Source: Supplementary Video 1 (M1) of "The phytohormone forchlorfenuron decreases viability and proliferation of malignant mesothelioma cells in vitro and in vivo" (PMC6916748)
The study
The authors test forchlorfenuron (FCF), a plant growth regulator that acts on septins (cytoskeletal proteins), on human and mouse mesothelioma cell lines, other tumour lines and mice.

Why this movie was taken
It is the control for a companion movie of the same line exposed to 80 µM FCF. It shows human ZL55 cells, from an epithelioid mesothelioma, without FCF; whether the solvent DMSO was added is not stated for this movie. It is a single greyscale, label-free field from an Incucyte live-cell imaging system, with no fluorescent marker. The printed clock runs from day 0, 0:00 to day 3, 14:00 (86 h), about 2 h per frame over 45 frames; the supplement gives 62 h, a mismatch that is not explained. The printed scale bar reads 0 to 100, probably µm (unit not shown).

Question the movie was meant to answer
How do the number, shape and arrangement of ZL55 cells behave over several days without the drug?

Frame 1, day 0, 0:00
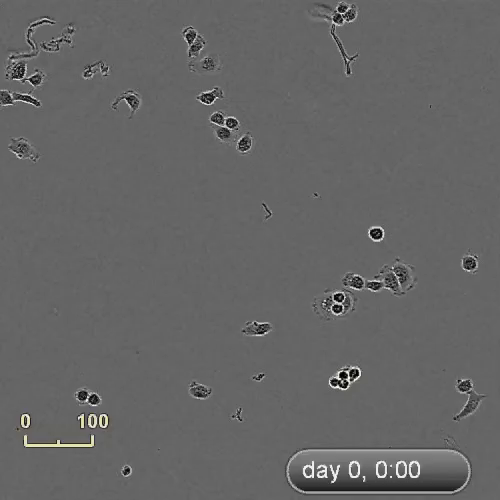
ZL55 cells come from an epithelioid mesothelioma, a tumour of the mesothelial lining. They grow attached to the dish: integrin adhesions grip the surface, actin pushes out lamellipodia, and actomyosin tension and cell-cell junctions shape the cells and hold neighbours together. To divide, such cells round up and then pinch in two with a contractile ring. Septins, GTP-binding proteins that form filaments alongside actin and membrane, help in that cytokinesis and in cortical stiffness and migration. Forchlorfenuron disturbs septin assembly, so this drug-free culture sets the baseline for spreading, movement and proliferation.

At the start the population is sparse, with roughly three dozen cells, alone or in small groups on mostly bare surface, so space should not limit growth. Attachment is uneven. Some cells are still compact and bright-edged, including a tight cluster of about four, while others have flattened to some 40 µm with thin, ruffled margins, and a few are elongated or crescent-shaped, as if polarised to crawl. This mix probably reflects recent seeding. Two flattened neighbours already share a straight border, suggesting early cell-cell contact. A single frame cannot tell whether the round cells are still settling, in mitosis or dying; whether they flatten, divide or break up will decide.

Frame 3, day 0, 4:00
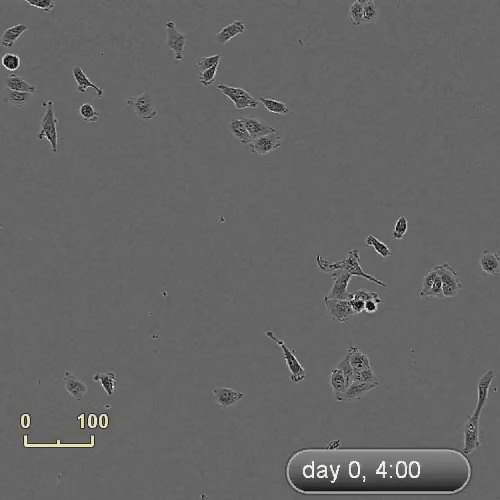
Most ZL55 cells finish attaching and spreading within these four hours, then begin to crawl. Integrin adhesion with actin-driven protrusion is the likely engine. The bright, compact cluster is only partly flattened after two hours, but by four it is a low island of polygonal cells with close shared borders. Those round cells were therefore mainly settling, not dying, and they kept their contacts while spreading, as suits an epithelioid line.

One round cell was different: it lay alone at the start, was a touching pair at 2:00, and is now two separate, elongated cells. This fits mitosis followed by cytokinesis and respreading, although the furrow itself fell between frames.

Elsewhere cells lengthen and draw out narrow processes. One, apparently the same isolated cell throughout, spread in place before moving some 60 µm with a long tail, probably by slow rear retraction. Two cells perched on flattened neighbours remain round, so whether they are viable is unresolved.

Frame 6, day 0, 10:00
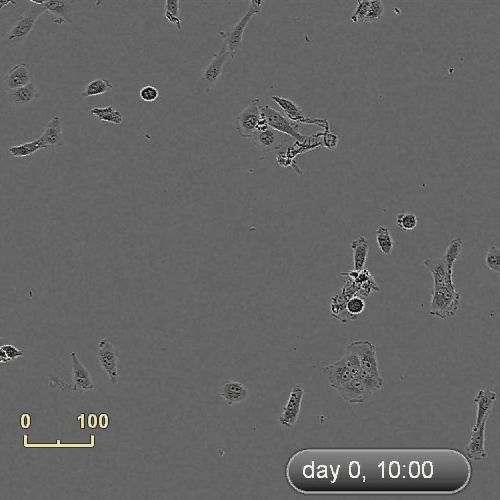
The ZL55 cells now behave as a motile, weakly cohesive population and are probably starting to cycle. The polygonal island stays together while its outer cells spread thinner over the bare surface, so its junctions hold as its free edges advance. Two elongated cells higher up crawl into the neighbouring small group. The isolated long-tailed cell loses its tail by 8:00, which supports slow rear retraction, probably by actomyosin pulling adhesions free.

One elongated cell became a compact doublet at 6:00 and then two stretched cells still touching, as expected of division and respreading, though the furrow was missed. Another flat cell rounded up smoothly between 8:00 and 10:00, probably entering mitosis; separation into daughters would confirm it.

Around the perched cells the group turns wrinkled and granular, suggesting some death, but one large smooth sphere there could be mitotic. The threads over the upper group are probably cell remnants, since similar strands lay on bare surface at 6:00.

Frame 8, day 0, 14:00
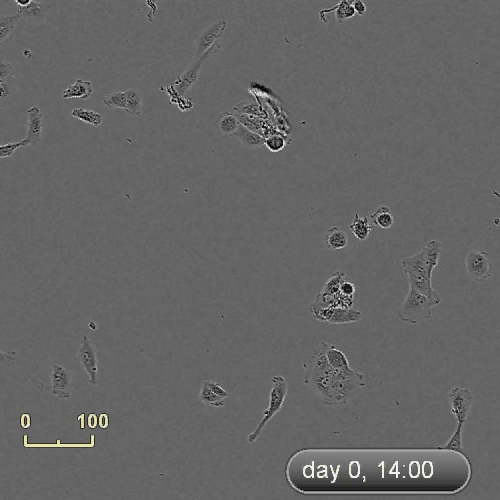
ZL55 proliferation is now confirmed: the flat cell that rounded up by 10:00 is a touching pair of unequally spread cells at 12:00 and two flattened cells side by side at 14:00. Mitotic entry, cytokinesis and respreading thus fit within about six hours, the furrow again falling between frames, and these daughters stay in contact. In the upper group a flat cell gives way at 12:00 to two bright touching bodies that are gone by 14:00, as expected of another division, and a new bright sphere there may be entering mitosis.

Other cells keep stretching and detaching. One near the polygonal island lengthens from about 60 to 110 µm by drawing out a tail, while another, tethered to the granular group by a narrowing neck at 12:00, breaks free and becomes compact, probably through rear retraction. The middle cell of the nearby row shrinks and turns spiky, from retraction or early death.

The large sphere on the granular group is gone by 12:00, when a thin margin appears below it, so it may have respread; division remains unproven. Strands newly reach the upper elongated pair and curl partly out of focus above another group, supporting mobile debris rather than cell processes.

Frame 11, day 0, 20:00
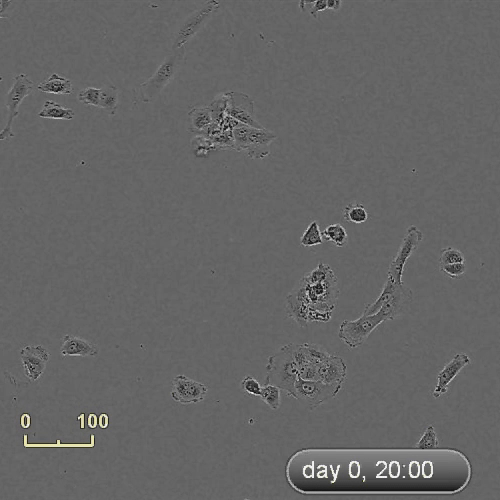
The ZL55 cells keep dividing while they spread. The lone flat cell beside the row-like group narrows to an oval by 18:00 and is two small cells pressed together across one sharp border by 20:00, as expected just after cytokinesis. The long-tailed cell near the polygonal island stretches to about 140 µm, then between 18:00 and 20:00 gives way to a compact touching pair at the island's edge. Probably it too rounded up and divided, though neither step was caught.

The row-like group draws out into a chain about 200 µm long whose cells stay joined end to end, so its contacts hold while its members pull apart. The tethered pair beyond it does separate.

As strands move off the upper group, flat cells with visible nuclei and shared borders appear beneath. The lower granular group also spreads a thin margin, so its texture may partly be overlying debris; I overstated death there. The spiky cell survives, compact and smoother, favouring retraction.

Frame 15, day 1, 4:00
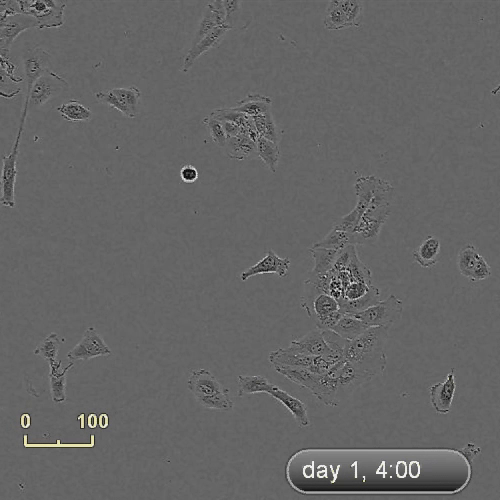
The ZL55 cells are now assembling into one epithelioid sheet, partly by colonies meeting rather than by division alone. The end-to-end chain reaches the polygonal island by 22:00 and has largely merged with it by day 1, 0:00. By 2:00 the island touches the granular group, and by 4:00 the group above has joined too, making a sheet some 350 µm long. Cells that meet stay and flatten against shared borders, presumably held by new cadherin junctions.

The chain's far cell pulls free instead, trailing a thread of roughly 120 µm that shortens and is gone by 4:00, again fitting rear retraction.

Proliferation continues. The two neighbouring cells near the opposite edge are flat at 22:00, both compact round doublets at 0:00, then respreading, so they probably divided almost together. The pair beside the island respreads as two linked cells, supporting the earlier inferred division. A new bright sphere below the upper group is probably entering mitosis; two rounded cells in the sheet remain unresolved.

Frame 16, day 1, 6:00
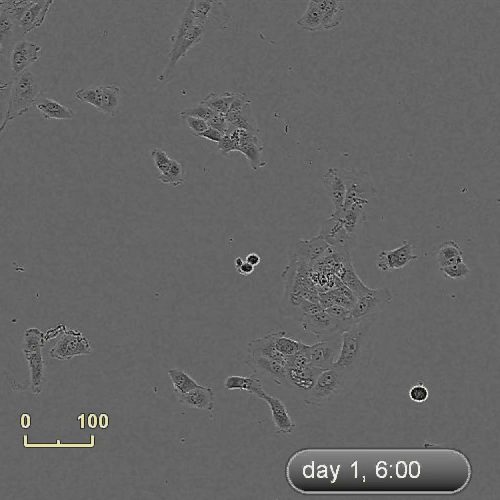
The ZL55 cells continue to divide, but the sheet turns out to be less firmly joined than it seemed. The sphere below the upper group is now two flattening cells in contact, so it was mitotic, and it split and began respreading within two hours. Near the opposite edge, a flat cell with a pointed end has become a smooth bright sphere, probably rounding up for mitosis.

The spiky cell beside the sheet went from spread to two small bright bodies plus a smaller fragment. This could be a fast division with a bleb or apoptotic break-up; respreading would decide.

Both rounded cells in the sheet are gone, replaced by flat cells with clear borders. They were probably viable and may have divided.

Between the polygonal island and the granular group a gap opens, with the island's edge drawn into concave arcs, as if actomyosin tension had outpulled young junctions. I was wrong that cells that meet stay together: this merger is partly reversible.

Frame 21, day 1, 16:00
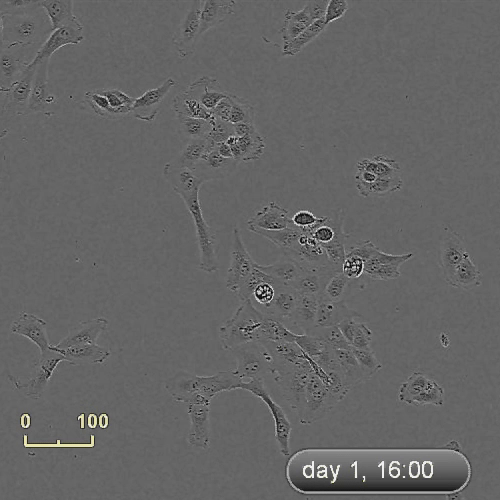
The ZL55 cells combine sustained division with repeated remodelling of contacts. The small bright bodies beside the sheet flatten into two cells by 8:00, so they came from a fast division with blebbing, not apoptosis; this pair then crawls to the sheet and joins it by 14:00. The sphere near the opposite edge also becomes two cells by 8:00. Two more cells round up at 10:00 and respread within two hours, as expected of mitosis.

The gap in the sheet closes between 8:00 and 12:00, so that retraction was transient: advancing margins met again and presumably rebuilt junctions. Meanwhile the pair at the sheet's upper end pulls away, leaving a separate compact cluster by 16:00, and two cells at the upper group's edge draw out end to end into a strand of roughly 150 µm.

Four round bodies appear on the sheet at 16:00. Two are smooth and may be mitotic; two have coarse, vesicle-like contents, suggesting dying or vacuolated cells, or dead ones that drifted in. Their fate is unresolved.

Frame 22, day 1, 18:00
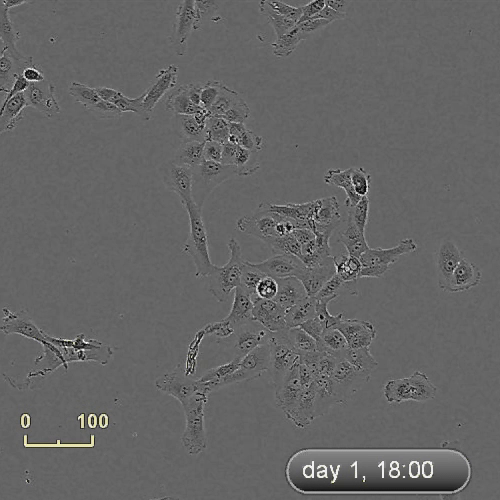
The ZL55 colonies are linking up again, while the sheet stays under tension. The strand of two stretched cells from the upper group now touches the sheet's edge, forming a narrow bridge, and the compact cluster that had pulled away has moved back roughly 40 µm and is joined to the sheet by a stretched cell, so that separation was reversible too. Elsewhere concave free edges deepen between the sheet's middle and lower parts, consistent with actomyosin pulling on cells that still hold at a few contacts.

The two smooth rounded cells have been replaced by flat cells with ruffled margins. They were therefore viable and probably mitotic, although movement in the crowd hides the daughters. A new bright, compact cell in the far upper group may be entering mitosis.

The two vesicle-filled bodies differ: one stays round, while the other becomes angular and lower among its neighbours. That could be a vacuolated cell spreading or a dead one collapsing, so neither fate is settled.

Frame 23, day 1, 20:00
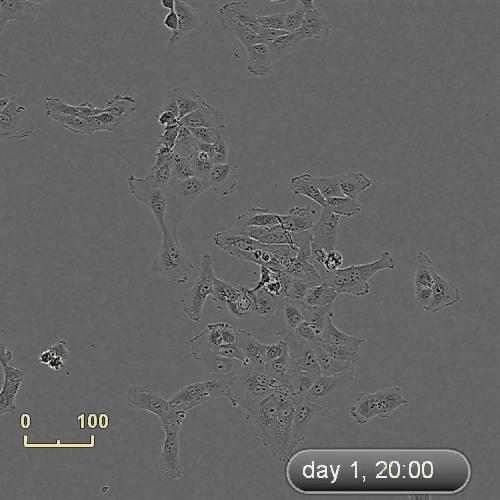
The ZL55 cells keep dividing while tension pulls the sheet open. The long cell at the top edge becomes a bright, compact doublet, as expected near cytokinesis. In the separate pair beside the sheet, a new border cuts across the upper cell, making three, and the cluster rejoined to the sheet flattens with one more cell where a dark oval cell lay. Both probably divided between frames.

The narrow bridge to the upper group has parted, and bare gaps widen through the sheet's middle. There, a flat cell gives way to a dark, shrunken body with taut strands at the gap's edge, from retraction or early death. The field also shifts by about 45 µm, and the companion culture's field jumps at the same clock time, so handling of the plate may have added to the strain.

The round vesicle-filled body is now a faint ring within a low cell, so it may have respread or been engulfed; the angular one looks round again. The strand-covered pair separates, one cell shrinking to a blebby clump, undecided between division and apoptosis. Because of the shift, the far upper group's possible mitosis cannot be followed.

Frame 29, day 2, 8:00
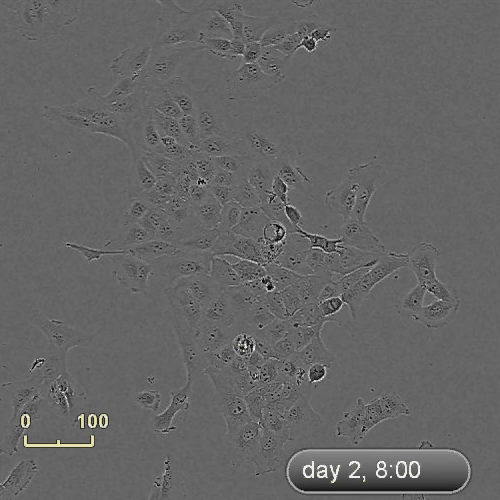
The ZL55 cells now turn separate colonies into one broad sheet, through division and fresh contacts between advancing margins. The gaps in the sheet's middle largely close by 22:00. On the flank below the upper group, a coarse granular cell at 2:00 is followed at 4:00 by a rounded opening with a dark, taut rim, which is sealed by 6:00. The upper group meets the sheet again around day 2, 2:00, and by 8:00 neighbouring cells and the far upper group have joined it, making a layer that spans about 680 µm and runs out of the field. Opposing tension evidently has not prevented junctions from re-forming.

Proliferation feeds this growth. The cell at the tip of the upper group's extension recoils and is a sphere at 22:00; elongated cells lie side by side there at 0:00, which fits mitosis, although a flat neighbour beside the sphere prevents a count of daughters. Near 2:00, cells in both small groups beside the sheet become compact, then respread, leaving four cells in one group and apparently three in the other.

A pair of small dense bodies stays condensed near the former gap for about ten hours, probably remnants of a dead cell. Vesicle-filled bodies recur, round then low and granular; repeated vacuolation or drifting dead cells could explain them. A smooth round cell near the lower edge may be mitotic.

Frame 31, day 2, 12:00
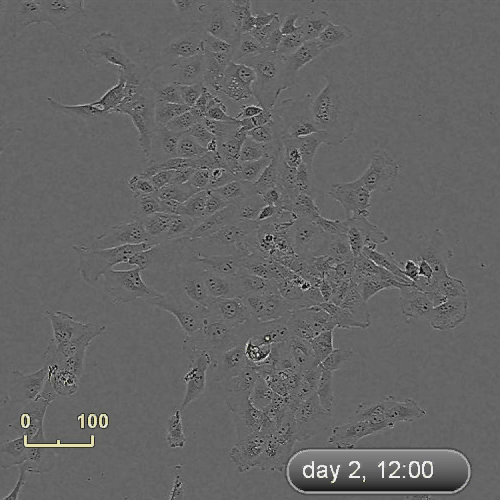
The ZL55 sheet consolidates as cells recently compact respread and advancing margins seal off bare surface. The mitotic-looking cell near the lower edge gives way to a pair of flat cells by 10:00, supporting division. The compact cells along the sheet's side and in the far upper group also flatten by then, so they were viable; some had probably just divided. A new sphere at the edge at 10:00 has a dark central band, probably a metaphase plate, but its daughters are lost among flatter cells by 12:00.

The stretched cell that already touched the four-cell group at 8:00 becomes a broad link of several cells by 10:00, and at 12:00 two compact bodies lie beside that junction, either new daughters or a blebbing cell. The group's triangular gap narrows to a slit. Below the upper group, a separate cell spreads and links to neighbours on both sides, leaving a small oval opening.

One vesicle-filled body collapses to a low granular patch by 10:00; another becomes a crescent around a clear space by 12:00. Vacuole fusion, or one cell engulfing another, could explain this.

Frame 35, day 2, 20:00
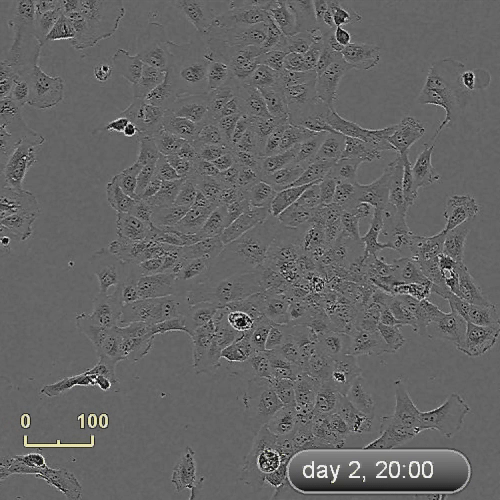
The ZL55 sheet keeps growing by division and by joining its neighbours, though its outer flank then contracts. A side colony stretches an arm to the sheet by 18:00 and is continuous with it by 20:00. On the opposite flank the small elongated group is broadly joined at 18:00, but at 20:00 only one narrow arm still points toward the sheet. The outer edge above, continuous at 18:00, becomes rounded bays crossed by a chain of stretched cells. The field jumps by about 65 µm in those two hours, as the companion culture's also does, so plate handling may have provoked the contraction. Inside, many cells are small, closely packed polygons, while edge cells stay broader. Rounded cells and a doublet at the upper edges give way to flat cells, as expected of mitosis; new compact pairs at 20:00 are probably dividing. The paired dense bodies stay condensed until 18:00, about twenty hours, far longer than any division here, so they are probably cell remains.

One large sphere behaves differently. At 14:00 it carries thin retraction fibres where flat cells lay at 12:00, so it probably rounded up in place; it meets the sheet edge by 16:00; at 18:00 a flat cell there holds concentric rings, and at 20:00 a vesicle-filled round body takes its place. A granular patch at the lower tip also rounds up like this. Drifting corpses alone now seem less likely than vacuolation or cell-in-cell uptake, still unproven without markers.

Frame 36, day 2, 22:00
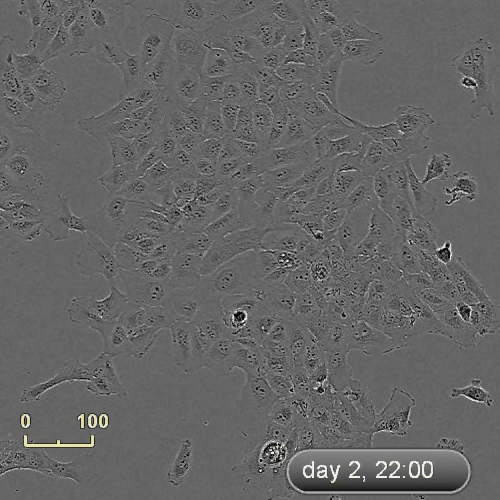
The ZL55 sheet seals most remaining openings on its stretched side, while a few edge cells break loose. Three rounded bays there fill with thin, overlapping margins within two hours, so lamellipodia probably crawl in and rebuild junctions faster than tension reopens them. At the same margin, the tether to the upper outlying pair is gone, one former bridge cell stands apart with a strongly ruffled, contracted outline, and a compact spindle-shaped cell now lies beyond the lower side group, probably pulled free of it.

The compact pairs at the upper edges flatten, and the dark, elongated cell with a bright body at the lower side becomes two flat, joined cells, supporting division. Two bright granular cells near the outer edge also give way to flat cells, so they were probably viable. Two new dense bodies appear there, mitotic or dying.

The vesicle-filled body at the lower tip persists with a spread skirt around it, whereas the ringed body shrinks to a dense core, consistent with a degraded internalised cell but also with collapse.

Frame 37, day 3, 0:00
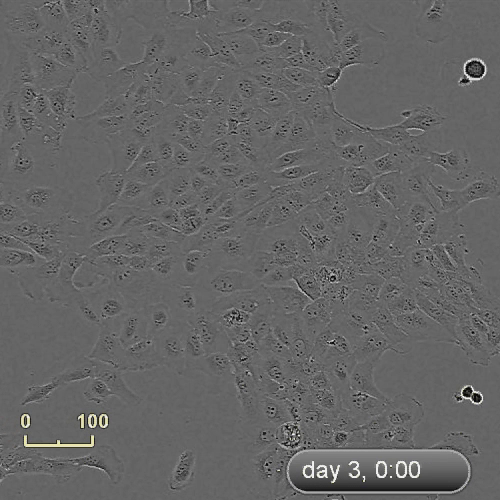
The ZL55 sheet recovers most of its loosened edge cells, and mitosis remains frequent at the margin. The contracted, ruffled cells beyond the outer edge give way to flat cells joined to the sheet, so their detachment was brief; protrusion and new junctions probably restored contact. On the opposite flank, broad cells now link the sheet to the neighbouring colony, leaving a small rounded opening and, above it, a larger bare bay about 80 µm wide.

The flat outlying cell in the upper group becomes a smooth sphere, as expected of mitotic rounding, while the dense body beside it stays small and separate, probably debris. At the nearby sheet edge, a compact cell shows a short dark bar that is probably a metaphase plate. Both dense edge bodies are replaced by flat cells, favouring division over death. The isolated spindle-shaped cell is now two bright bodies plus a fragment, either blebbing division or apoptosis.

The ringed body's dense core becomes a low, coarse granular patch, weakening my idea of a steadily degraded internalised cell.

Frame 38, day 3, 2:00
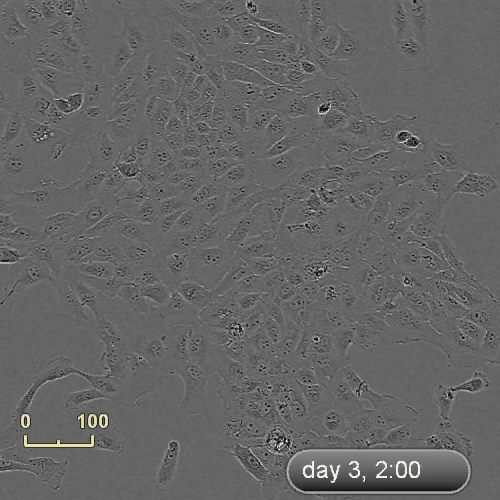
The ZL55 cells keep dividing at the margin while thin protrusions push into the remaining bays. The former spindle-shaped cell settles its question: its two bright bodies are now elongated cells joined by a narrow process, so this was a blebbing division followed by respreading within two hours, not apoptosis.

The upper outlying sphere has gone, and three flat cells occupy that group where one lay flat before. That count fits mitosis, but none sits where the sphere was, so displacement of a loosely attached cell or loss of the link cannot be excluded. A dense doublet has appeared on the nearby sheet edge and another compact pair in the opposite colony, both probably near cytokinesis. The cell with the possible metaphase plate no longer shows its bar, and its daughters are not identifiable.

Along the outer edge, ruffled margins replace much of the taut concave border, suggesting lamellipodial advance over contractile tension. The vesicle-filled body at the lower tip persists.

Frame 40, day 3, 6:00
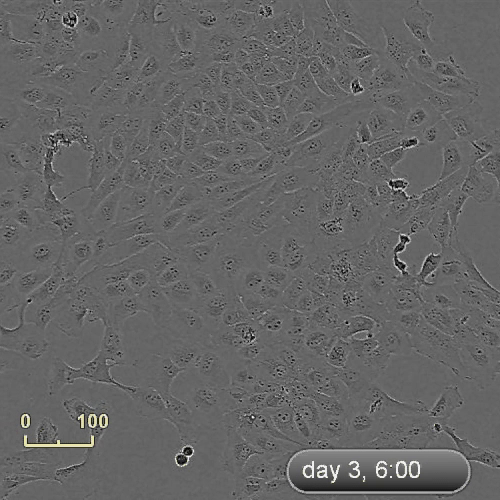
The ZL55 sheet keeps adding cells but tears open again as contraction outpulls its contacts. At 4:00 cells at the outer edge have contracted into a dark, taut strand; by 6:00 rounded gaps open just inside that side, where the sheet had been continuous, rimmed by dense, shrunken cells. The bay toward the opposite colony is covered by flat cells at 4:00, then reopens to about 60 by 85 µm. Its jagged rim carries coarse granules like those of the vesicle-rich flat cell that lay there two hours before, so that cell's contraction or death may have started this hole. The lower margin draws into concave arcs. Actomyosin pulling on a few remaining junctions is likely; mitotic rounding could also have contributed, since the dense cells' fate is open. The lamellipodial dominance I suggested at 2:00 was thus short-lived.

Division is clearest in the isolated elongated cell below the sheet: a smooth sphere at 4:00, two small round touching daughters at 6:00. In the opposite colony a cell shows a short dark bar at 4:00, probably a metaphase plate. The earlier doublets give way to flat cells, fitting respreading, and a new edge doublet at 4:00 is also gone two hours later.

The tip's vesicle-filled body disappears by 4:00, leaving flat cells there, so it detached or respread.

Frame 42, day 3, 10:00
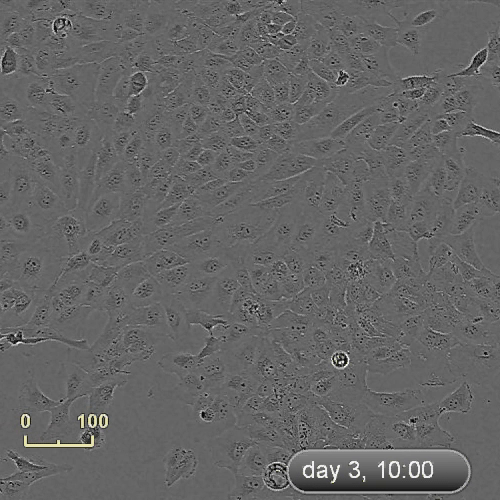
The ZL55 sheet repairs most of its tears within two hours. By 8:00 flat cells with shared borders fill most of both gaps near the outer side. A small oval opening left there is gone by 10:00, while another small opening nearer the margin persists; the hole toward the opposite colony is sealed. The dense cells lining the gaps give way to flat ones, so most were probably contracted or mitotic, which weakens cell death as the main cause. Such speed favours crawling lamellipodia and renewed junctions over new cells. Division still goes on: at 8:00 a spindle-shaped cell on the site of the sealed hole shows a sharp dark bar across its middle, as expected of a metaphase plate, and flat cells occupy the place by 10:00.

Contraction shifts to free margins instead: dark, taut cells edge a bare bay at the upper outer corner, and another draws out along the lower opposite flank. A smooth sphere at the outer edge at 8:00 is gone by 10:00. A small adjoining pair nearby could be its daughters, though a retracted cell lies there too.

The isolated daughters below the sheet respread into a ruffled patch whose cell count is unclear. A vesicle-filled body persists in the upper colony, and two large ones newly appear low in the sheet, their origin still open.

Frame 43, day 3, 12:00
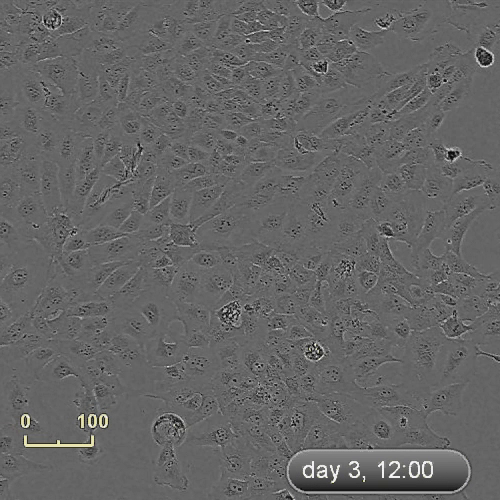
The ZL55 sheet relaxes where it was most taut, but contraction pulls at other free edges. The dark strand along the lower flank gives way to flat cells around a broad concave bay. The nearby torn pocket is largely filled, leaving a small rounded opening, so crawling margins and new junctions probably repaired it. At the outer side the stretched dark cells have gone; a smooth sphere and a small bright body now sit along that edge, perhaps rounding for mitosis, though recoil or death is possible. Two compact cells in the upper colony also give way to flat cells, so they were probably viable.

The vesicle-filled bodies may have more than one origin. A low granular patch inside the sheet has risen in place into a compact, coarse-textured body, favouring vacuolation or cell-in-cell uptake. The large one at the lower end, about 40 µm across, vanishes, while another of about 50 µm appears some 155 µm away, joined by a neck to the isolated cells. Drift of a loose body remains possible. A smaller round body that lay only about 50 µm from that spot at 10:00 and is now gone is a nearer candidate, and fresh rounding would also fit.

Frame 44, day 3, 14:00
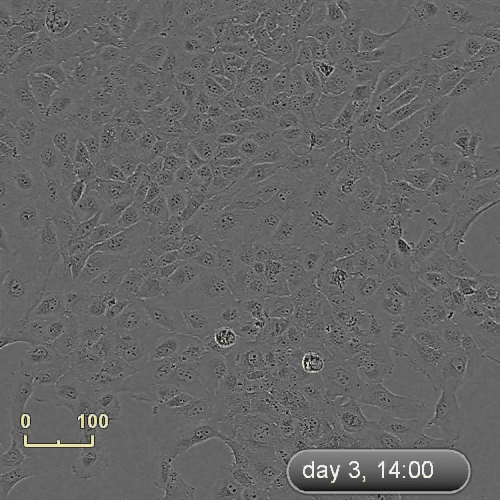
The ZL55 sheet ends the movie still dividing and re-forming contacts. The small bright body at the outer edge is replaced by two small cells pressed together, as expected of mitosis, which makes recoil or death less likely there. The sphere farther up that edge is also gone, with flat cells in its place, though its daughters cannot be singled out.

Flat cells cover most of the small concave bay just inside that margin, but a new bare gap some 40 µm wide lies beside a dense, shrunken cell there. The rounded opening on the opposite flank has closed, again fitting lamellipodial repair. The larger outer bay keeps its taut, dark rim. At the lower end, a stretched cell arches toward the isolated group and links it to the sheet around a bare bay.

The large vesicle-filled body there has vanished; two remain low in the sheet and one in the upper colony, their origin unresolved. A small dense body in the upper sheet, present since 2:00, has stayed condensed for twelve hours without respreading, so it is probably the remains of a dead cell.

Over 86 hours, roughly three dozen drug-free cells became an almost continuous sheet of several hundred, probably through repeated division plus some immigration. Its junctions re-form faster than contraction permanently breaks them.

